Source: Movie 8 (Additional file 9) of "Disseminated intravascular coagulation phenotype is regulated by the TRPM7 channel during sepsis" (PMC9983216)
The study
The authors ask whether the TRPM7 channel, which is permeable to divalent cations including calcium, plays a part in coagulation during endotoxemia, using cultured endothelial cells, mice, zebrafish, rats and septic patients' blood.

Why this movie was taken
It belongs to a set following circulation in living zebrafish larvae injected in the heart with 20 nL of saline or endotoxin (LPS, 100 ng) at 4 days post fertilization and imaged about 24 h later. This larva is a trpm7 crispant (F0 CRISPR-Cas9 knockout) in the Tg(fli1:eGFP)y1 background. Green marks endothelial cells and platelets (thrombocytes). The caption says endotoxin was injected, but the main text cites this file for the saline-injected crispant, so the injection is uncertain. Single panel: confocal time lapse of a caudal vein segment above the midgut. The methods give one image every 2 s for 60 s; this file has 16 frames, so its exact interval is unsure. No scale is given.

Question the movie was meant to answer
How do fluorescent platelets move through the caudal vein in a trpm7 crispant larva after injection, and how many are seen?

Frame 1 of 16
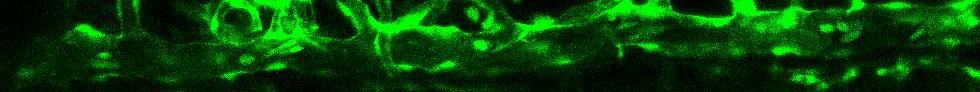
The caudal vein carries blood from the larval tail back toward the heart, inside a thin endothelial wall that normally keeps thrombocytes, the nucleated fish counterparts of platelets, circulating without sticking. The fli1:eGFP reporter outlines that wall: endothelial cells form a long, dimmer channel, with bright strands and small loops along one side that are probably connecting vessels and venous plexus. Red cells carry no label, so flowing blood is mostly dark.

In mammalian endothelium, inflammatory calcium entry can trigger release of von Willebrand factor and capture of platelets. TRPM7, a channel fused to a kinase, is a candidate route for that calcium. Disrupting trpm7 tests whether endotoxin needs it to make the vessel prothrombotic; F0 crispants are usually mosaic, so some cells may retain the channel. Whether this larva received endotoxin or saline is unsettled.

At this moment the vein segment looks continuous and open, with no obvious mass plugging it. Compact fluorescent bodies lie along and within the channel, including a bright one and a fainter, elongated one in the close-up. Some may be thrombocytes, but endothelial cell bodies bulging from the wall could look the same. One frame cannot separate them or show flow; bodies that change position between frames would be the circulating candidates.

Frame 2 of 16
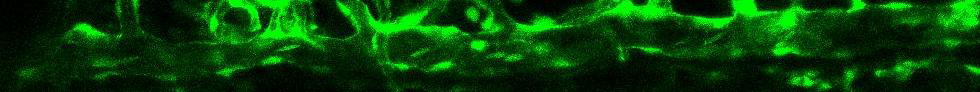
Blood is flowing through this stretch of caudal vein, carrying fluorescent cells with it. About eight bodies lay free in the lumen in frame 1, and at least seven have no counterpart at the same place one frame later. Among them are three compact ones that sat together, one bright and two fainter. The endothelial wall beside them shifts by far less than a cell's length, so a focus or position change is an unlikely explanation, and these were not endothelial cells bulging from the wall. They are best read as circulating thrombocytes, which fli1:GFP is known to label (PMC3388482), although the reporter could also mark some other blood cells.

Elsewhere along the vein about seven other bodies, mostly slender, now lie where the lumen was clear, so replacement is as quick as removal. The cells travel too far between frames to be matched, so no speed can be read. Their elongation may partly reflect movement during the scan.

The bright patches along the opposite margin and the plexus loops stay put, consistent with fixed endothelium, though adherent thrombocytes there cannot be excluded. No plug is visible.

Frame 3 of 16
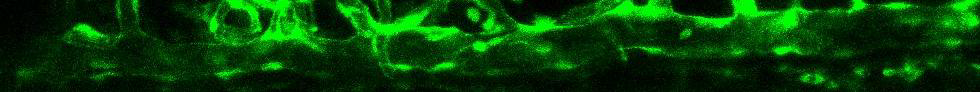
Flow continues through the vein, and cells in the lumen turn over within one interval while some labelled bodies at its edges stay. In the close-up, two elongated bodies in mid-lumen have left and the space is now dark, while a new slender body lies higher in the channel. It could be one of the same cells displaced or a fresh arrival. A small oval cell has appeared further along.

The new slender body lies almost against a compact bright one that has barely moved while its neighbours were swept away. The bright one is therefore probably held at the wall, either as an endothelial cell body or as an adherent thrombocyte. Their closeness in one frame could be a passing overlap, so it does not show capture or aggregation.

A connecting vessel that joins the vein also brightens, both inside it and at its mouth. Labelled cells are probably passing through that junction, since the endothelium around it keeps its shape.

Several bodies along the opposite wall keep their places. Counting every bright body as a platelet would therefore overestimate the circulating number. The lumen remains open, with no growing clump.

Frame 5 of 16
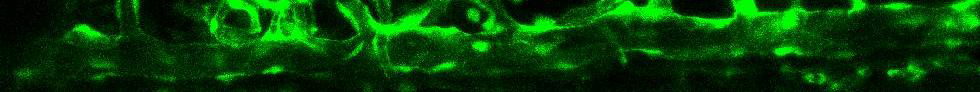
Thrombocyte-like cells keep passing through the vein without being held. The slender body that lay against the compact bright one in frame 3 has left, while the bright one stays put. That supports a passing overlap rather than capture. The small oval cell further along the lumen has also gone.

Between these frames, two elongated cells appeared in that further stretch, one beside a thick, bright part of the endothelial wall, and both had cleared by frame 5. Even a cell close to the endothelium therefore stayed no more than about one interval, with no sign of lasting adhesion. A short slender body now sits just inside the lumen at the mouth of a connecting vessel, perhaps a new arrival.

Traffic is thinning: about four mobile bodies were visible in frame 3, two clear ones in frame 4 and one in frame 5, though fast or out-of-focus cells could be missed. The lumen remains open. Quick clearance fits a non-adhesive endothelium, but cannot be credited to trpm7 loss without knowing the injection and seeing controls.

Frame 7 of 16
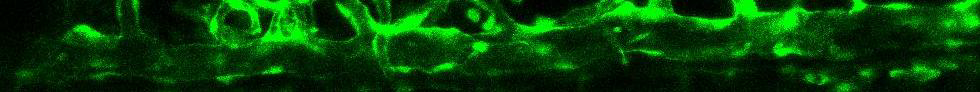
Labelled cells cross this segment intermittently rather than in a steady stream. The short slender body at the mouth of the connecting vessel had gone by frame 6, when no clearly mobile cell was visible in the lumen. In frame 7 about five new bodies are spread along the vein. A small round one and a slender one lie together beside a thin strand of endothelium that has not moved, two more sit further along toward the opposite wall, and another lies next to the compact wall-bound body. They are probably new thrombocyte-like arrivals. Closeness for one frame does not show aggregation or capture; later frames must show whether they stay. The compact bright body remains, now through several turnovers of its neighbours, so it still reads as fixed.

Outside the main lumen, on the gut side, a cluster of labelled bodies was almost still through frames 4 to 6 and then lengthens in frame 7. This could be tissue shifted by gut movement, or cells moving slowly in small vessels. It should not be counted as caudal vein traffic or clotting.

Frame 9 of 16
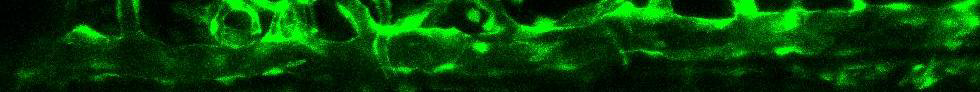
Thrombocyte-like cells pass through in a brief burst, and most clear again within one interval. The round and slender pair from frame 7 had gone by frame 8, so their closeness was a passing encounter rather than aggregation. In frame 8 a bright oval cell lay in mid-lumen just above a wall-bound body, and about five other bodies were spread along the vein, including a larger one that may be two cells overlapping. By frame 9 the oval cell had left, while its wall-bound neighbour remained, probably as endothelium. About four fainter or slender bodies are left in the lumen.

One possible exception is a small oval body near the opposite wall in frame 8, which is followed in frame 9 by a thinner body at almost the same place. This could be one cell slowing or rolling along the endothelium, or a second cell passing; it does not establish adhesion.

The gut-side cluster now rearranges markedly between successive frames while the vein wall stays still. No clump grows in the vein.

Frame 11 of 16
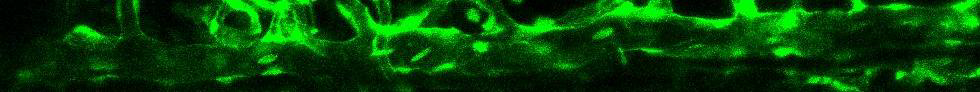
Thrombocyte-like cells arrive in another burst after a lull, so traffic through the vein remains intermittent. The thin body near the opposite wall in frame 9 had gone by frame 10, which argues against lasting adhesion there, though it may have slowed briefly before leaving. Frame 10 shows only one clearly mobile cell, an oval one in the lumen below the thick stretch of endothelium. By frame 11 it has gone and about six new bodies appear: an oval one close above a wall-bound body, one lying across the paired endothelial strands beside a connecting vessel, a slender one in mid-lumen, an oval one further along, and two fainter ones beyond that. They are spread out rather than clumped; whether the one at the strands is held needs later frames.

The wall-bound bodies keep their places through both lull and burst, which supports reading them as fixed endothelium. On the gut side, labelled structures shift and lengthen again while the vein wall stays still. Gut movement carrying its small vessels is a likely cause, but slow cell movement remains possible. The main lumen stays open.

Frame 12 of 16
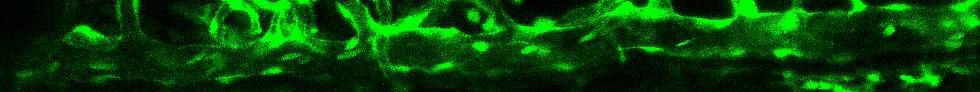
This is the densest burst so far: about eleven thrombocyte-like bodies lie along the vein, and none of them is clearly held over from frame 11. The slender mid-lumen cell and the oval one above the wall-bound body have left, while that wall-bound body remains. So the burst grows by new arrivals rather than by cells being retained.

In the close-up, an oval cell now lies just under the endothelial wall at the mouth of a connecting vessel, where the lumen was empty, with a fainter streaked body beside it. The streaking probably reflects movement during the scan. Their position near the wall and each other does not yet show adhesion or aggregation. Other bodies are scattered upstream and downstream, several slender and oblique.

The paired endothelial strands next to that vessel had looked hooked in frame 11, because a labelled cell lay across them. That body has gone and only the strands remain, so the cell was passing rather than held there. No clump is building in the vein.

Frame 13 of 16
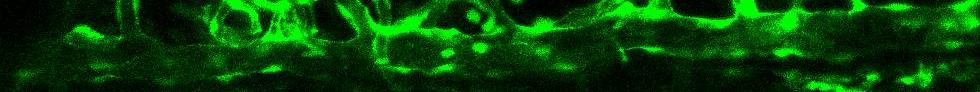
The vein again clears its labelled cells without holding them, and the dense burst of frame 12 falls from about eleven bodies to four. The oval cell just under the endothelial wall at the connecting vessel has gone, along with its streaked neighbour, leaving only the thin wall that the cell had lain against. Neither adhesion nor aggregation followed that close approach. The slender cells in mid-lumen further along have also left.

Replacement is modest. A small round body now lies in mid-vein, close to the compact wall-bound one, and is probably a newly arrived thrombocyte. A fainter elongated body lies beneath the thick plexus endothelium on the other side of the connecting vessel, and a small one sits near the upper end of a thin endothelial strand. The wall-bound body has kept its place, again pointing to fixed endothelium.

A compact bright body also lies at the foot of the paired strands beside the connecting vessel, where nothing comparable was visible in frame 12. It appeared within one interval, so it is probably another cell passing or pausing at the wall; one frame cannot show a deposit. The main lumen remains open.

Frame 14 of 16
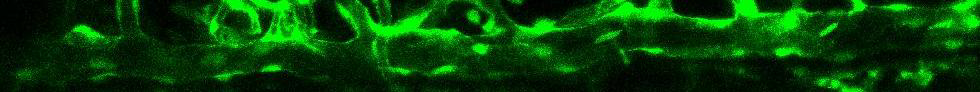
Flow delivers another small set of labelled cells while removing the last. A bright, slender cell now lies free in the lumen below the thick stretch of endothelium, where the space was empty, a second has appeared nearer mid-vein, just under the wall, and a third lies further along. The small round cell beside the compact wall-bound body has gone and that body remains, so their closeness was again a passing encounter. The body at the foot of the paired strands has also left, so it was not a lasting deposit.

All three arrivals lie obliquely across the vein and lean the same way, as nearly all the free bodies in earlier frames did. Fish thrombocytes are typically spindle-shaped (PMC3388482), but cells tumbling at random would lean both ways. The shared slant is therefore better explained by cells moving in a common direction while the scan crosses them, perhaps with some alignment by the stream. Either reading suits unattached cells better than cells spread on the endothelium.

The gut-side labelled cluster has changed shape again outside the vein, which stays open with no growing clump.

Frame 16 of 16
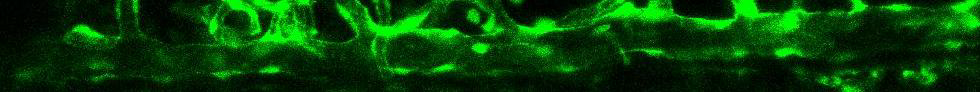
Labelled cells pass through in one more burst, then the vein nearly empties, again without retaining them. In frame 15 about seven bodies occupied the lumen, including one beside the paired strands at a vessel junction, a branched shape beneath another junction that may be two overlapping cells, and four spread further along. By frame 16 these had gone, leaving one clear oval body under the wall, probably a new arrival because that spot was empty in frame 15.

In the close-up, the slender cell was followed nearby by a broader, wedge-shaped body, then by empty lumen. This could be one cell that slowed and turned, or a different cell or overlapping pair passing through; it did not become a lasting clump.

Across the movie, roughly zero to eleven clearly mobile thrombocyte-like cells appear per frame, about four on average, while wall-bound bodies persist and the vein stays open. The gut-side structures have largely settled in these last frames. This fits unobstructed flow with little adhesion. Whether trpm7 loss protected against endotoxin cannot be judged without the confirmed injection and matched controls.

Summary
The caudal vein returns blood from the tail toward the heart. Healthy endothelium lets thrombocytes, the fish counterparts of platelets, pass without sticking. In mammals, calcium entry can make endothelium release von Willebrand factor (PMC7442956) and capture platelets, and TRPM7 is a candidate calcium route.

In this trpm7 crispant, fli1:eGFP-labelled cells crossed an open vein throughout the 16 frames, which span about 30 s at 2 s per image or about 60 s if the interval was longer. About eight luminal bodies were present in frame 1 and at least seven were gone by frame 2. Traffic then alternated between a near-empty lumen (frames 5–6, 10 and 16) and bursts: about six cells in frame 8, eleven in frame 12 and seven in frame 15. Cells that came close to the wall or to each other (frames 3, 7, 12 and 13) had left by the next frame. Endothelium and several compact wall-bound bodies kept their places, and no clump grew. Labelled structures on the gut side rearranged strongly around frames 7–12 and then settled, outside the main vein.

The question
Partly answered. Thrombocyte-like cells move through the vein intermittently, singly or in bursts, and most stay in one place for no more than one interval. I saw roughly zero to eleven clearly mobile cells per frame, about four on average: none in frame 6, eleven in frame 12 and one in frame 16. Frames 1–2, 7–8, 12–13 and 15–16 show clearance best. No cell that could be confirmed as mobile stayed attached.

A total cannot be given, because cells cannot be matched between frames, fast or out-of-focus ones may be missed, and fixed endothelial bodies look similar. Speed is unreadable. Nearly all free cells lean the same way, which suggests one common direction of travel, but not which end is the heart.

The paper's companion movies give only a loose comparison. Larvae with intact trpm7 showed roughly three to five moving bodies per frame after saline and about two after endotoxin, by a rough automatic count, and a crispant labelled as saline-injected showed about six. This larva sits nearer the saline ones. With one larva per movie, different fields and an uncertain injection, it cannot say whether trpm7 loss prevented endotoxin-induced adhesion.

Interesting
1. Labelled cells come in bursts and lulls. The counts vary about twice as much as independent random arrivals would, but show no regular rhythm in 16 frames. Pooling in the upstream plexus, varying flow, or cells drifting in and out of focus could each cause this. Fast imaging with heartbeat recording would separate them.

2. Some cells may slow near the wall. Bodies at nearly the same place in frames 8–9, and a slender then wedge-shaped body in frames 14–15, could be brief rolling or tethering, or successive different cells. Such near-coincidences are about as common as chance predicts (12 between successive frames, about 10 expected), so confidence is very low. High-speed imaging with a cd41:GFP thrombocyte reporter and a differently labelled endothelium would settle it, and blocking von Willebrand factor would test tethering.

3. The gut-side labelled cluster rearranges in one bout and settles again while the vein wall stays still. I am confident of the change but not its cause. Gut contraction moving small vessels seems likely, since the larval zebrafish gut contracts intermittently (PMC8821699), with slow flow or creeping cells possible. Volume imaging alongside a gut-muscle marker, with and without suppressed motility, would distinguish them.

